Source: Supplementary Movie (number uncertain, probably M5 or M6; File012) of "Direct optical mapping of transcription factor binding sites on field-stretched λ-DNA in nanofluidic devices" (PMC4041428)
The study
The authors develop a nanofluidic device to locate proteins on single DNA molecules in vitro, using E. coli RNA polymerase (RNAP) holoenzyme crosslinked to bacteriophage λ-DNA. No cells are filmed. One DNA end carries a fluosphere that is held at the junction of a microchannel and a 60 nm deep slit; an electric field pulls the DNA into the slit.

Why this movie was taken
It follows a DNA–RNAP complex while the field is switched. DNA is stained with YOYO-1 (green); RNAP carries an antibody-coupled quantum dot (red channel, shown magenta). Labels in the first frame point to the DNA, the quantum dot and the fluosphere end (bottom). Single merged two-colour view, epifluorescence, 100× objective; captions in the frames announce field changes. Frame interval and scale bar are not given.

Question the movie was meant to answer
How do the DNA and the quantum dot signal behave when the electric field is switched, and does this help judge whether the signal is a real bound protein?

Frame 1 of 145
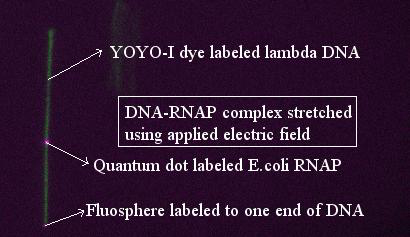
A single λ-DNA molecule (about 48.5 kb) is held stretched by two opposing forces. The field pulls on its negatively charged phosphate backbone and draws it into the slit, while the fluosphere, too large to enter the 60 nm gap, anchors one end at the entrance. Because every segment is pulled, tension should be greatest beside the fluosphere and fall towards the free end. Opposing the stretch is the chain's entropic tendency to coil, so the DNA should shorten when the field drops.

E. coli RNAP holoenzyme recognises promoters through its sigma subunit; here crosslinking fixes it to the DNA, and the antibody-coupled quantum dot reports its position. Switching the field tests that attachment: a dot on bound RNAP should move with its DNA segment and return to the same relative position, whereas a stuck or free dot should not.

At present the complex is extended, as the caption states: YOYO-1 traces a thin, nearly straight molecule, slightly broader at its free end, probably because low tension there lets it fluctuate. One quantum dot lies on the DNA about 43% of the way from the fluosphere. Uneven stretching prevents a direct conversion to base pairs, and colocalisation in one frame does not yet prove binding. A faint, blurred streak nearby is probably another DNA molecule.

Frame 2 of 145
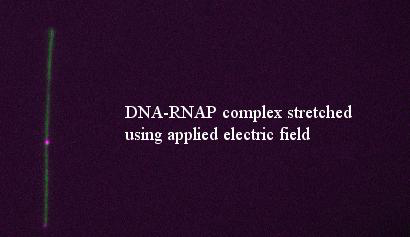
The tethered DNA stays in mechanical balance: the field's pull still matches its entropic recoil, so its extension is essentially unchanged and the fluosphere end remains in place. The quantum dot also keeps its relative position, about 42–43% of the way from the fluosphere. This is expected for crosslinked RNAP, but a dot stuck to the slit wall beneath the DNA would look the same while nothing moves, so the attachment remains untested.

The dot is brighter now. This probably reflects fluctuating quantum dot emission, and the label arrow that touched it earlier is gone; it need not mean that more RNAP has bound.

The faint neighbouring streak has disappeared while this molecule has stayed. If it was DNA, it was probably untethered and swept away by the field, which would fit the fluosphere's role as the anchor, although its departure was not captured.

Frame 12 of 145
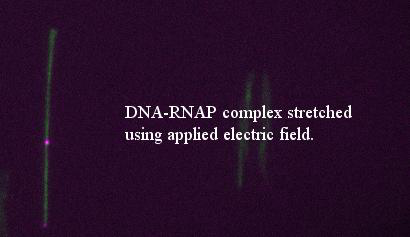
The tethered DNA stays under steady tension, but its free end sways thermally. Its length hardly changes, while the outer part bends first to one side, then back and over to the other, and the stretch between fluosphere and quantum dot stays almost straight. This supports the tension gradient proposed earlier: each segment is pulled by the charge of all the DNA beyond it, so little force restrains the tip.

The RNAP-linked dot keeps its position, but the DNA beneath it barely moves either, so a dot stuck to the wall is still not excluded. A sharp bend at the dot would hint at pinning; the early bend instead lies well beyond it.

Untethered DNA is swept along by the same field. One blurred molecule comes in near the entrance, is alongside the outer tether one frame later and is leaving beyond the tip in the next, covering about half the tethered length per frame. A parallel pair then enters and reaches mid-slit at a similar pace, while a fainter one appears on the other side of the tether. This shows directly the pull that the fluosphere resists. Each streak is about as long as its step per frame, so motion blur sets most of its length.

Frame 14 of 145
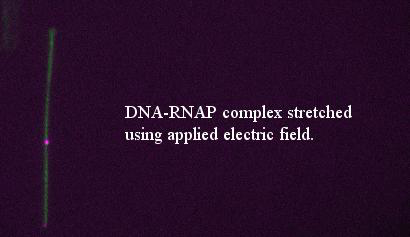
The field keeps sweeping free DNA through the slit while the anchored molecule holds still. The pair of blurred streaks advances from mid-slit to beyond the tip and then out of view, and the fainter one on the other side follows the same direction. Each moves by a little over half the tethered DNA's length per frame, the same pace as the earlier free molecule, so the driving force is steady. In the anchored molecule that pull becomes tension, so its extension hardly changes and only the outer part bends slightly.

The parallel pair is probably two molecules, though one looped molecule is possible.

The quantum dot stays at the same place on the DNA while its neighbours rush by. A dot free in solution would probably drift or diffuse away, so it must be held by RNAP or by the wall, and only a field change can separate these.

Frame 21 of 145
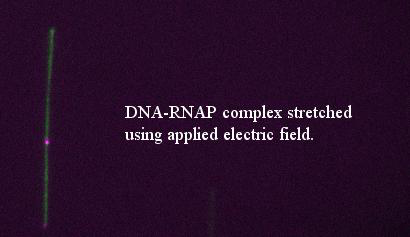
The tethered DNA remains in the same force balance, with its extension and the quantum dot's relative position (about 43%) essentially unchanged. The field is therefore probably still steady, and RNAP attachment is still untested.

The free end keeps fluctuating on a faster timescale than the rest. At one point the outermost DNA spreads into a faint fan, then sharpens again, while the segment below the dot stays narrow. The tip probably swept through several positions during a single exposure, as expected where little DNA lies beyond to pull on it. A brief loss of focus is unlikely, because the dot stays sharp.

Meanwhile, a free DNA molecule crosses the slit well away from the tether, moving toward the tip side by roughly 0.6 of the tethered length in one frame before it disappears, and another appears near fluosphere level at the end. Their shared direction suggests that the field drives DNA similarly across this part of the slit, so the anchor, rather than a locally weak field, explains why the tethered molecule stays.

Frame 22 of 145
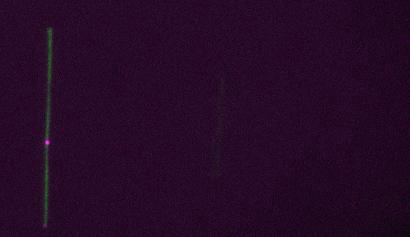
The field is still on, because free DNA keeps migrating while the tethered molecule stays stretched. The faint molecule that had just appeared near fluosphere level is now deep in the slit, assuming it is the same one. Its leading end has advanced by nearly 0.6 of the tethered DNA's length in one frame, about the same as the earlier free molecules. This similar step suggests a steady driving force, so passing DNA serves as an internal check on the field even though the caption has gone.

The anchored DNA turns that same pull into tension and keeps its length. Its outer part has swung back slightly and lies straighter, a small thermal movement like those before. The RNAP-linked quantum dot remains about 42% of the way from the fluosphere. With no change in extension, this still cannot separate bound RNAP from a dot stuck to the wall.

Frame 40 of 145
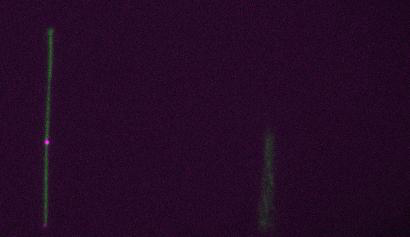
A free DNA molecule collides with the anchor and hangs on it before slipping away. It arrives just beyond the fluosphere, then drapes into a U: a bright arm runs beside the tethered DNA, a fainter arm lies on the other side, and the bend sits just past the fluosphere on the microchannel side. The fluosphere probably acts as a post, with the field pulling both arms toward the tip. The bright arm keeps advancing, past the quantum dot and on toward the tip, until the bend lets go and the whole molecule slides off beyond the tip. The visitor is held for about three frames, whereas unobstructed molecules cross the view in about two. It leaves no visible DNA behind, so lasting entanglement is unlikely.

The anchored molecule is not recoiling meanwhile, because its tip stays at full reach and the fluosphere keeps its place under the extra load. The RNAP-linked dot stays about 42% of the way from the fluosphere while another DNA slides along it. It is therefore held firmly, though a wall-stuck dot would survive this too.

Other free molecules still pass, and one finally enters at fluosphere level, indicating that the field is still on. The outer DNA leans and straightens as before.

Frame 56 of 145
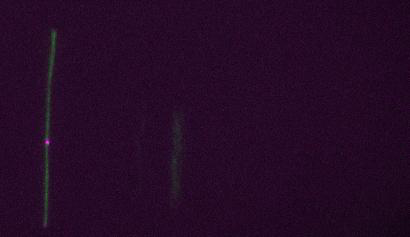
The anchored DNA stays in the same force balance, with its length unchanged and the RNAP-linked quantum dot about 42–43% of the way from the fluosphere. The tip swings to one side, straightens and leans back, while the segment below the dot hardly shifts, consistent with thermal motion under low end tension.

Free molecules keep appearing near the entrance, in mid-slit or beyond the tip, so the field is still on. Their blurred streaks tilt slightly, the same way the tethered molecule now leans. Both are probably following the local field direction, with thermal sway around it.

The tether also remains structurally intact. In other work, illuminated YOYO-1 can generate radicals that nick and eventually break DNA; a double-strand break here would release the outer piece into the stream and shorten the molecule, and neither is seen. Single-strand nicks would be invisible. Without a field change, RNAP binding still cannot be distinguished from wall sticking.

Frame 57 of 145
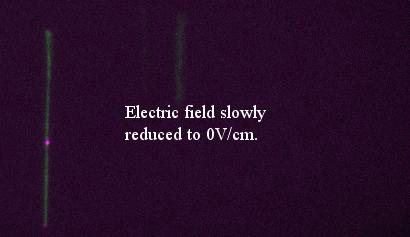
The test of RNAP attachment is now announced, with the caption saying that the field is being slowly reduced to 0 V/cm, but the DNA has not yet visibly responded. Free DNA still migrates toward the tip side by about half the tethered length in this frame, close to earlier steps, so the driving force is probably still near its starting value. The anchored molecule keeps its extension, and its outer part has only swung back straighter, as it did before.

A small drop in field could also go unnoticed in the tether: strongly stretched DNA is known to lose little length until the tension falls considerably. Recoil should then be greatest in the weakly tensioned outer DNA.

The quantum dot remains about 43% of the way from the fluosphere. If it is on bound RNAP, it should be drawn toward the fluosphere as the DNA beneath it shortens, whereas a wall-stuck dot should stay behind.

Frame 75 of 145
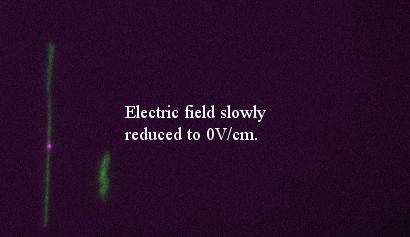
The DNA has begun to recoil as the falling field lets its entropic elasticity win ground. The tip at first stays almost level, then retreats within a few frames and holds, leaving the molecule about 6–7% shorter while the fluosphere has not moved. Free molecules report the drive directly: their steps shrink steadily, from nearly half the tethered length per frame to a little over a third, and the latest one is shorter and brighter, as less motion blur would give. The pull thus falls by about a third before the tether has lost more than 2–3%, which fits the stiffness of strongly stretched DNA.

The DNA beyond the quantum dot has shortened by about 8%, against about 5% for the part nearer the anchor, as the tension gradient predicts. The tip also bends markedly at one point, as weaker end tension would allow.

The dot has moved toward the fluosphere with its DNA and shifted sideways as the molecule leaned. This is the first direct evidence against a wall-stuck dot and supports attachment through RNAP, though the displacement is still small. Its relative position rises slightly, to about 44%, as expected when the outer DNA shortens more.

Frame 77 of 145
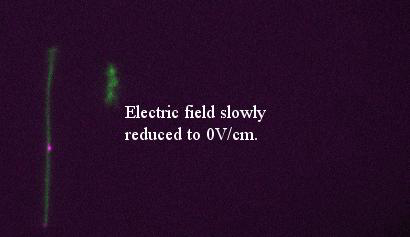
The field has fallen to perhaps half its earlier strength, and the tethered DNA keeps yielding to its entropic recoil. A free molecule reports the drop: it still migrates toward the tip side, but by only about a quarter of the tethered length per frame, against half or more before. Even so, the anchored DNA shortens by only another 2–3%, showing how weakly the extension of well-stretched DNA depends on force. The tip first bends, then straightens and retreats.

The RNAP-linked dot again moves slightly toward the fluosphere and stays near 43–44% of the DNA length. This second shift with the DNA strengthens the case against wall sticking. The parts on either side of the dot shorten by similar fractions, so this small step neither supports nor rejects faster outer recoil.

The free molecule now shows lumps, probably locally compact DNA, so motion blur cannot account for its whole length.

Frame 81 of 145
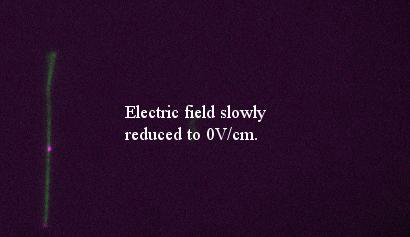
The falling field lets the tethered DNA recoil a little further: it stays nearly level at first, then its tip draws back, leaving the molecule about 2–3% shorter with the fluosphere still in place. Most of this loss lies beyond the quantum dot (roughly 3–4%, against about 1% nearer the anchor), which again favours faster recoil where tension is lowest. The outermost DNA repeatedly widens and sharpens, and it ends bent, consistent with thermal sway under weak end tension.

Free DNA still migrates toward the tip side, now by about a fifth of the tethered length per frame. A second, fainter molecule advances at nearly this pace while its shape flexes. It may be shorter or less stained, but free-solution mobility is known to be nearly independent of length for long DNA, so both should report the same modest fall in field.

The RNAP-linked dot stays near 44% of the DNA length; its shift is too small here to add much to the attachment test.

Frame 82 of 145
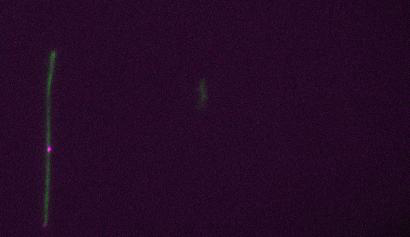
The field is weaker but not yet zero, because the faint free molecule still migrates toward the tip side. It advances by roughly a fifth of the tethered length, much as in the previous steps, although the caption partly hid its starting point. The caption's disappearance therefore does not mean that the reduction is finished.

The tethered DNA does not recoil further in this frame. Its blurred, bent end sharpens and reaches about 1% farther out, a thermal-sized change, so part of the last small shortening was probably end fluctuation rather than lost tension.

The free molecule spans less than a fifth of the tether's length and its trailing part kinks sideways. With no anchor to turn the field's pull into tension, it can stay loosely coiled, though it may also be a shorter fragment.

The RNAP-linked dot stays at about 44% of the DNA length. Since the DNA beneath it hardly moves, the attachment test gains nothing here.

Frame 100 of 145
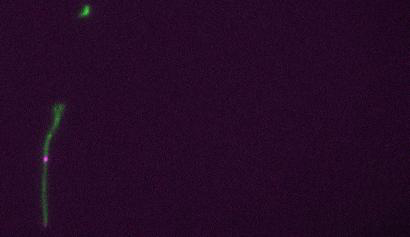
The collapsing field now lets entropic recoil win decisively in the outer DNA. A free molecule comes in beside the fluosphere and travels up alongside the tether, its YOYO-1 signal constant, so it is the same one throughout. It slows from about a tenth of the tether's starting length per frame to a standstill beyond the tip, so net transport has reached zero. It also becomes compact and brighter, as expected for a relaxing coil with less motion blur.

The tethered DNA shortens by about 30%, in bursts rather than evenly. DNA beyond the quantum dot loses about 43–45% of its length, but the part nearer the anchor only about 13%. This strongly supports the tension gradient: the end, pulled by the least charge, recoils first, thickening and bending.

The dot follows its DNA toward the fluosphere, by about 5% of the starting length, making permanent wall sticking unlikely. Its rise from 44% to about 55% of the DNA length fits uneven recoil and need not mean RNAP sliding. A brief bend at the dot could suggest transient pinning, but the main bend later lies beyond it.

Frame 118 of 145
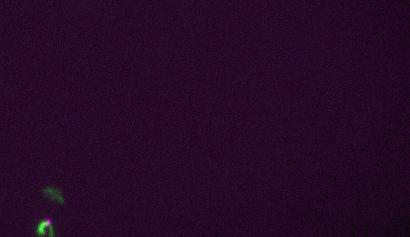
Simple recoil has given way to reverse transport: something now carries DNA back out of the slit toward the microchannel. The free molecule hesitates, then returns along its path by about 5–7% of the tether's starting length per frame. Zero field alone should leave it only diffusing, so a residual fluid flow or a slightly reversed net field is likely; the frames cannot separate these.

The tethered DNA first shortens, its low-tension end gathering into a compact coil. Its outer part then swings over, passes the fluosphere and runs on out of view toward the microchannel, taking about half of the molecule's YOYO-1 signal with it and leaving a hairpin near the entrance. The same driver could pull it, and once part of it reaches the wider channel, its gain in conformational freedom would draw out more; such an entropic force is known to oppose DNA in narrow channels (PMC5634460).

The quantum dot travels with the DNA almost to fluosphere level, strong evidence against permanent wall sticking and for attachment through RNAP. However, it sits at or near the fold and pauses there while outer DNA moves past. The bulky complex probably drags on or briefly sticks to the 60 nm slit, so the pinning hint I discounted earlier deserves more weight. Folding makes its fractional position unreadable.

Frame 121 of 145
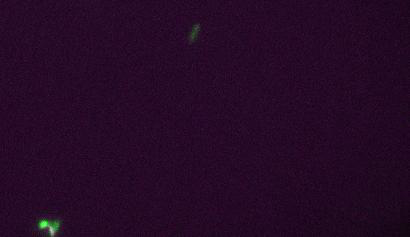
Reverse transport now acts across the slit. A second free DNA molecule comes into view from deeper in the slit and moves toward the entrance at about the same pace as the first. Such a similar return by well-separated molecules makes diffusion or a local disturbance unlikely, but a residual fluid flow and a slightly reversed net field would both produce it.

The tethered DNA stays folded around its anchor. The RNAP-linked quantum dot slides along the thin DNA stem and is now past fluosphere level, so the outer DNA beyond it, and then the dot itself, are being drawn into the microchannel. The compact bright globule beside the fluosphere is probably the slack DNA between anchor and dot, as expected for a nearly tension-free stretch, rather than the outer arm. The dot's continued movement with the tether strengthens attachment and makes lasting pinning at the fold less likely; drag or brief sticking remains possible.

The first free molecule finally reaches the complex and overlaps it beside the fold. Some of the branched YOYO-1 signal is therefore this visitor, and contact or entanglement cannot be judged from the overlap.

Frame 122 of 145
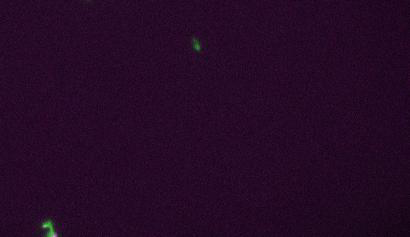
Reverse transport continues, and the slack DNA beside the anchor is now being pulled out too. The bright globule opens within one frame into a thin hook that runs from the fluosphere over into the stem leading to the microchannel. The RNAP-linked quantum dot moves a little farther that way and is just at the edge of view, so the DNA beyond it is already outside. This again argues against lasting pinning, though its position along the folded DNA remains unreadable. The fluosphere itself keeps its place at the hook's other end.

The free molecule deeper in the slit moves again toward the entrance, at roughly the earlier pace, while it shortens and tilts the other way, as expected of loosely coiled DNA under little tension. A faint patch of YOYO-1 signal at the deep edge of view may be a third molecule. This steady return still fits either residual flow or a slightly reversed net field.

The side branch made by the first visitor is gone; it has probably passed toward the microchannel, but it could be hidden in the hook.

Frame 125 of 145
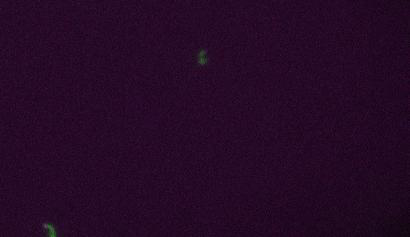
Most of the tethered DNA has now left the slit. Only about 15% of its YOYO-1 signal remains in view, as a thin strand running from the fluosphere over a short bend and out toward the microchannel. The fluosphere still sits where it was, so the anchor holds while the rest of the molecule hangs on the other side of the entrance. Because the dot lay about 43% of the way along, this strand is probably DNA nearer the anchor than the dot.

The RNAP-linked quantum dot is therefore out of view: it was last seen crossing the edge with its DNA. Its absence does not show detachment.

The reverse transport is weakening. The free molecule in the slit slows to about half its earlier pace and barely shifts in the last step, while its coil rounds up and then lengthens into two lobes, probably an ordinary shape fluctuation. This could mean that the residual flow or slightly reversed field is fading or being balanced; a single pause cannot show whether the forward field is returning. The faint deep patch never enters, so its direction cannot be judged.

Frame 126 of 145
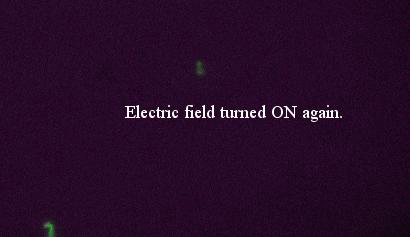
The DNA has hardly responded to the field that the caption says has been turned on again. The free molecule moves toward the slit entrance by a step typical of its earlier return, instead of reversing toward the tip side. The caption therefore probably marks the very start of the switch, before the forward pull outweighs the residual flow or slightly reversed field. This renewed step also means that the full pause just before was probably a brief fluctuation on top of the slowing. The free DNA stays compact and two-lobed, as a relaxed coil would.

The tethered DNA still shows only its short bend between the fluosphere and the edge of view, with most of the molecule on the microchannel side. Slightly more of its YOYO-1 signal is in view, which could be a first pull back into the slit or a fluctuation of slack DNA. The RNAP-linked quantum dot is still out of view. The decisive test is whether it returns as the DNA re-extends and settles at about 43% of its length, as attached RNAP predicts.

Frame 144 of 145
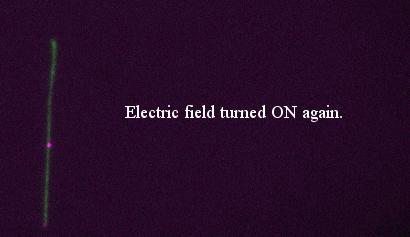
The restored field has pulled the tethered molecule back out of the microchannel and stretched it into the slit again. The response starts late: the free molecule drifts a little farther toward the entrance, stalls, then reverses and leaves toward the tip side. The tethered DNA pours back past the fluosphere as a bright clump, with all its YOYO-1 signal returned, so it has not broken. It then unfolds rapidly, with a lump near the quantum dot and a thick end marking slack DNA, before the last few per cent of extension return more slowly, as expected for DNA that stiffens when stretched. It ends about 6% short of its starting length.

A separate faint DNA patch re-enters with it, runs ahead and leaves. Its YOYO-1 signal matches that of the earlier visitor, so it is probably that molecule, which argues against lasting entanglement. It moves by just under a fifth of the tether's starting length per frame, about a third of the opening pace, so the field is weaker than at the start.

The dot re-enters from the microchannel side as a moving smear on the DNA, then sharpens at about 43% of the length from the fluosphere, its original relative position. It had therefore not detached, and its rise to 55% reflected uneven recoil, not lasting sliding. This reversible movement rules out permanent wall sticking and strongly supports stable attachment, probably through crosslinked RNAP. It cannot by itself exclude direct, nonspecific binding of the dot to DNA or identify a promoter.

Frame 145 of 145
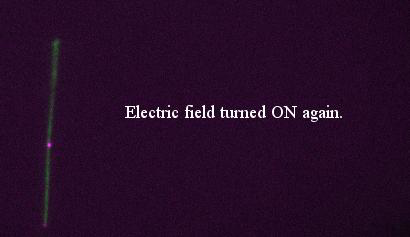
The re-stretched DNA is in a new force balance at a slightly lower tension. Its length now stays the same within about 1%, but that is about 5–6% below the starting length, with the larger loss beyond the quantum dot, where tension is lowest. This fits the weaker restored pull that the returning free molecule showed, although the last slow creep of extension may not be quite finished. Only the outer part still moves. It swings slightly sideways and straightens, and its YOYO-1 signal broadens towards the tip while the segment below the dot stays narrow. The tip probably moved during the exposure, as the tension gradient predicts, and the sharp dot argues against defocus.

The dot holds at about 43% of the length from the fluosphere, with no sign of drifting after its return. Across the whole field cycle it therefore behaved as a fixed mark on the DNA, which answers the movie's question: switching the field separates a DNA-attached signal from a wall-stuck or free dot. That the attachment runs through crosslinked RNAP remains an inference from the labelling, and would need controls without RNAP to confirm.

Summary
The field pulls on the DNA's phosphate charge while the fluosphere anchors one end, so tension balances entropic coiling and falls toward the free tip. In frames 1–57 the DNA stayed extended, its tip swayed, and free molecules swept past at about half its length per frame; one draped around the anchor in frames 23–27 and slipped off. After the reduction was announced in frame 57, the tether shortened slowly (about 10% by frame 77), then in bursts by frame 100, mainly beyond the RNAP-linked quantum dot, as free DNA slowed to a standstill. From about frame 103 DNA moved back toward the entrance. The tether folded over its anchor and was drawn into the microchannel until only about 15% of its YOYO-1 signal remained in view at frame 125. The fluosphere held its place. The field-on caption appeared at frame 126; the DNA was pulled back in from about frame 129 and stretched by frame 144, to about 94% of its starting length. No clock is shown, so only frame numbers can be given.

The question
The movie answers it clearly for attachment and partly for protein identity. The DNA shortens as the field falls and re-extends when it returns. The dot moves with it: it is at about 42–43% in frames 1–57, shifts toward the fluosphere in frames 75–100, leaves with the DNA past the entrance at frame 122, re-enters with it around frames 131–132, and is back at about 43% in frames 144–145. A permanently wall-stuck or freely diffusing dot would not do this. Its rise to 55% in frame 100 fits uneven recoil. In frames 123–130 it was out of view with most of the DNA, so tracking is interrupted. In another movie of this study, a row of tethered DNA likewise withdraws to the entrance when the field is off and re-extends when it returns, with a dot again travelling on one molecule. Nothing here separates crosslinked RNAP from a dot or antibody bound directly to DNA; that needs no-RNAP controls.

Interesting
First, re-extension falls short, by about 6–7% beyond the dot but 4% nearer the anchor. A weaker restored field is the likeliest cause (fairly high confidence): free DNA moved about 18% of the tether's starting length per frame in frames 134–137, against about 53% before the reduction, and the final tether length matches that of the partly reduced field around frames 70–75. This assumes even frame spacing. Recording the voltage and following the plateau longer would test it.

Second, DNA leaves the slit at nominal zero field. Free molecules return too, so residual flow or a slightly reversed field must act. For the tether, the entropic advantage of the wider microchannel probably adds to it once its outer arm is out (moderate confidence); an entropic force opposing DNA entry into narrow channels is known (PMC5634460). The dot lingered at the fold in frames 113–115, so drag of the complex in the slit is plausible (low confidence). Tracer beads at zero and reversed field, and tethers with and without bound protein, would distinguish these.

Third, only one dot is seen, although λ carries several promoters. This could mean sparse RNAP occupancy, incomplete labelling or nonspecific binding. About 42% of the tether's YOYO-1 signal lies between anchor and dot, so the site is probably near 42% of the sequence from the tethered end, if staining and illumination are even (moderate confidence). On the standard λ map the strong promoters pL, pR and pR' lie within roughly the last quarter of the genome, so neither orientation places this dot on them; a weaker promoter or a nonspecific site is more likely (low to moderate confidence). Mapping many molecules of known orientation, with promoter mutants, would identify it.

